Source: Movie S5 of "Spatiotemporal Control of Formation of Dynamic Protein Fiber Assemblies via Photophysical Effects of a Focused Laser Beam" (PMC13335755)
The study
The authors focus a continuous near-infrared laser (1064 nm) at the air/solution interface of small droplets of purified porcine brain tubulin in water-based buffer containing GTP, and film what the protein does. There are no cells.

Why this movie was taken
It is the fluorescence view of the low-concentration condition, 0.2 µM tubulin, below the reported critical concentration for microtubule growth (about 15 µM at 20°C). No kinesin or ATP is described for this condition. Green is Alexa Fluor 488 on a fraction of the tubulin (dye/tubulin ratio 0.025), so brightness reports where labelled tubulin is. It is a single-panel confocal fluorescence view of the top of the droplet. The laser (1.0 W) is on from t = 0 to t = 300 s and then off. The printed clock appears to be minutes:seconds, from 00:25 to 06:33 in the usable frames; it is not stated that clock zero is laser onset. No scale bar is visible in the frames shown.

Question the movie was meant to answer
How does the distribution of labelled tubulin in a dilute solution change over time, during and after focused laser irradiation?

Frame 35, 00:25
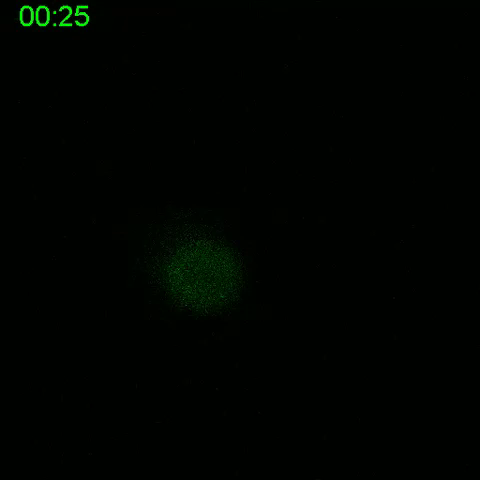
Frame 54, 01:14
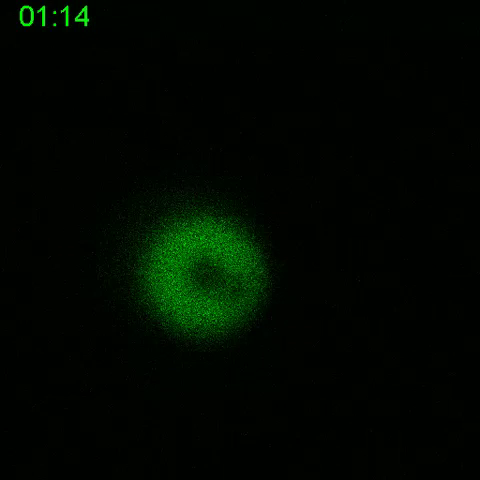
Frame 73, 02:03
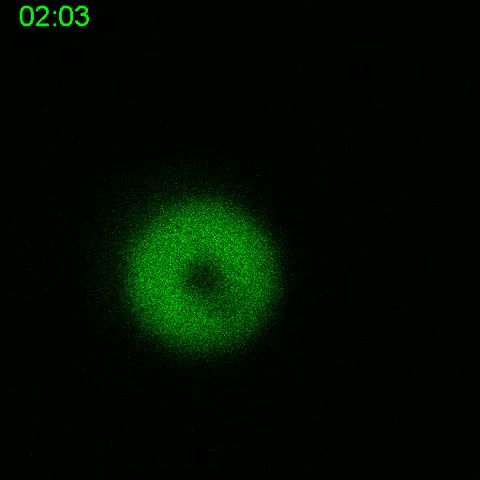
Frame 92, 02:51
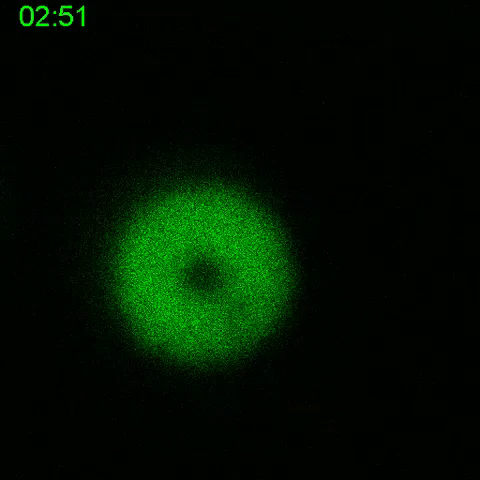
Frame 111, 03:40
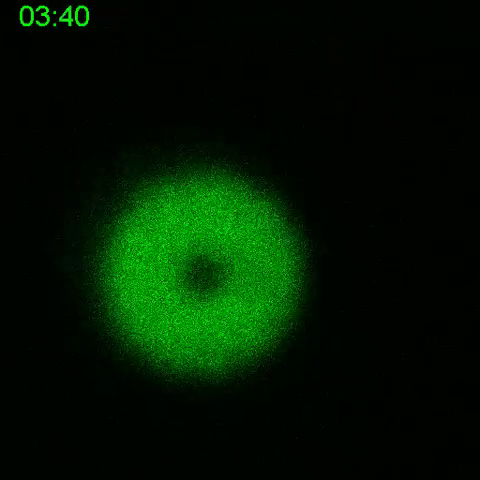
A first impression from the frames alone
Enriched tubulin grows as a layer of nearly constant density whose area increases at an almost steady rate, far below the growth threshold. In the frames the enriched patch becomes a ring that keeps widening from 00:25 to about 05:30. The notes measure near-linear area growth, a threefold brightening mostly before 01:14, and only small density gains later. No bright background of 0.2 µM tubulin is visible, so the local enrichment is large. Growth at the margin at fixed density is what a surface phase, close-packed film or condensed layer would do if fed at constant supply; this is inference. It suggests that the laser collects tubulin into a state with its own preferred density and does not simply form a concentration peak at the focus. A diffusive front also gives linear area growth, and detector or display saturation could mimic a density limit. Whether local tubulin passes the reported ~15 µM threshold is unknown.

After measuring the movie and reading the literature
Laser-gathered tubulin patch widens steadily while brightening
In one movie, a laser focused on the surface of a very dilute tubulin droplet builds a fibrous patch whose area grows at a nearly constant rate for about five minutes, but the patch also keeps getting brighter for most of that time, so it does not show a layer of fixed density.

The tests that would settle density (calibration, z-stack, inert-protein control, repeats) cannot be run on these files. What follows rests on one 0.2 µM fluorescence movie.

At 0.2 µM, tubulin should not make microtubules, yet a laser focused at the droplet surface gathers it into a bright ring. The first reader proposed a layer of preferred density growing only at its margin. The widening survives; the constant density does not.

Signal starts at clock 00:10. Half-maximum area then rises near-linearly to 05:31 (R² 0.998, window rates 121-142 px²/s), about 1.2 µm²/s with the figure's scale bar. The exact law is uncertain: the first seconds are faster, and the exponent is 0.84-0.94 with a realistic onset but 1.09-1.19 when onset is free. Thresholded areas follow brightness flicker; half-maximum area does not.

Peak brightness goes from 30 to 94 by 01:12 and on to 162 by 05:30. Area-mean brightness rises about 2.5-fold between 35 and 330 s. Annuli already inside the rim gain a further 24-33% when covered early, but only 3-15% when covered late. So brightness does flatten late, and then falls from 266 s near the centre and 325 s further out while area still grows. That late behaviour suits neither simple infill nor a fixed density, and focus or dye effects may shape it. Pixels are not saturated.

The object itself is visible in transmission: an aggregate with radial spikes, concentric lines and a dark core. Its outer dark band lies within 12 px of the fluorescent edge in 114 of 128 frames. Crossed polarisers, in a separate run, show bright quadrants with radial streaks. This is the shell-like fibre aggregate the authors describe. Outward growth together with infill or thickening is my inference. A body of fixed density slowly filling the optical section is not excluded; a spreading concentration peak fits poorly.

Linear area growth is not special to dilute tubulin: it holds in the one 20 µM fluorescence movie opened (S2, R² 0.999), and Fig. S1 already plots it. Nor does the black surround prove large enrichment, since 20 µM tubulin also looks black before the laser.

The nearest other paper opened, on trapped lysozyme (PMC12087825), already shows enriched protein reaching far beyond the focus. Left as new are only the 0.2 µM area and brightness curves. The area rate is about 23-fold below that at 20 µM for 100-fold less protein, one movie each; its cause is untested.

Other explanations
1. Surface phase, film or condensate with its own preferred density (first reader): about 10%. For: brightness gain slows after about 03:45, late-covered annuli gain only 3-15%, and the rim sharpens relative to size. Against: area-mean brightness rises about 2.5-fold from 35 s, early annuli gain 24-33% after being covered, and S4 and S6 show fibres, not a uniform film. In Fig. S2 the 0.5 W patch looks dimmer than 1 W and fades from 240 to 300 s (by eye, 20 µM, display scaling unstated). Not excluded: a body of fixed density gradually filling the optical section gives the same curve.

2. Diffusive concentration front: about 3%. For: linear area. Against: width/radius falls from 0.36 to 0.20 and the centre is dark.

3. Focus or interface shift across the optical section as the main cause: about 8%. For: inner annuli start to fall at 266 s and outer ones at 325 s. Against: S4 shows the object itself widening, and half-maximum area is uncorrelated with flicker. It probably shapes the brightness curve.

4. Saturation making a false plateau: about 2%. No clipping; a nonlinear display remains possible.

5. Bleaching, heating or self-quenching: may contribute to the late fall and dark core; not separable here. The buffer held an oxygen scavenger.

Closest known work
Nearest: PMC13335755 (source, opened). Same assembly; area curve at 20 µM and the 0.2 µM growth in words and pictures. Left as new: only the 0.2 µM area and brightness curves.

PMC12087825 (opened at passages): optical trapping of lysozyme makes a condensate plus a surrounding high-concentration domain, with calibrated fluorescence. Condensate stays about 3 µm while concentration rises; 20 µm away it rises almost linearly to about 2.2-fold. Same: protein gathered far beyond the focus. Differs: other protein, concentrated solution, fixed-size condensate.

PMC12569677 (opened at passages): apoferritin condensate grows to 1.2 µm with a broad, uniformly bright area; the authors suggest quenching at the densest centre. Differs: much smaller and slower.

PMC9464242 (opened at passages): scattered laser light extends binding of gold particles outside the focus; earlier swarms reached tens of µm. Differs: metal particles at glass.

PMC13261097 (abstract only): an optically trapped ionic-liquid droplet grows and concentrates at high power.

Kudo et al. colloid assemblies and the α-synuclein surface condensate (PNAS 2024) were seen only as citations; not read.

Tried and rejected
Saturation: no clipping. Self-similar diffusion profile: rejected. Linear radius: fits slightly worse than linear area. 'Slightly faster than linear' area law: withdrawn, because it needs an onset before any signal. Constant supply: weakened by the total-fluorescence rates. S4 band as an independent area law: too noisy, R² 0.72. Fixed-threshold areas: follow brightness flicker, r 0.40-0.52. Single-frame annulus maxima (30-40% gains): replaced by smoothed values (3-33%). Black background as proof of large enrichment: weak, because 20 µM tubulin before the laser is also at the floor (1) in S2. Comparing S5 and S2 plateau brightness: settings unknown. Literature: 8 searches found no published constant-density growth law for trapped tubulin in this collection.

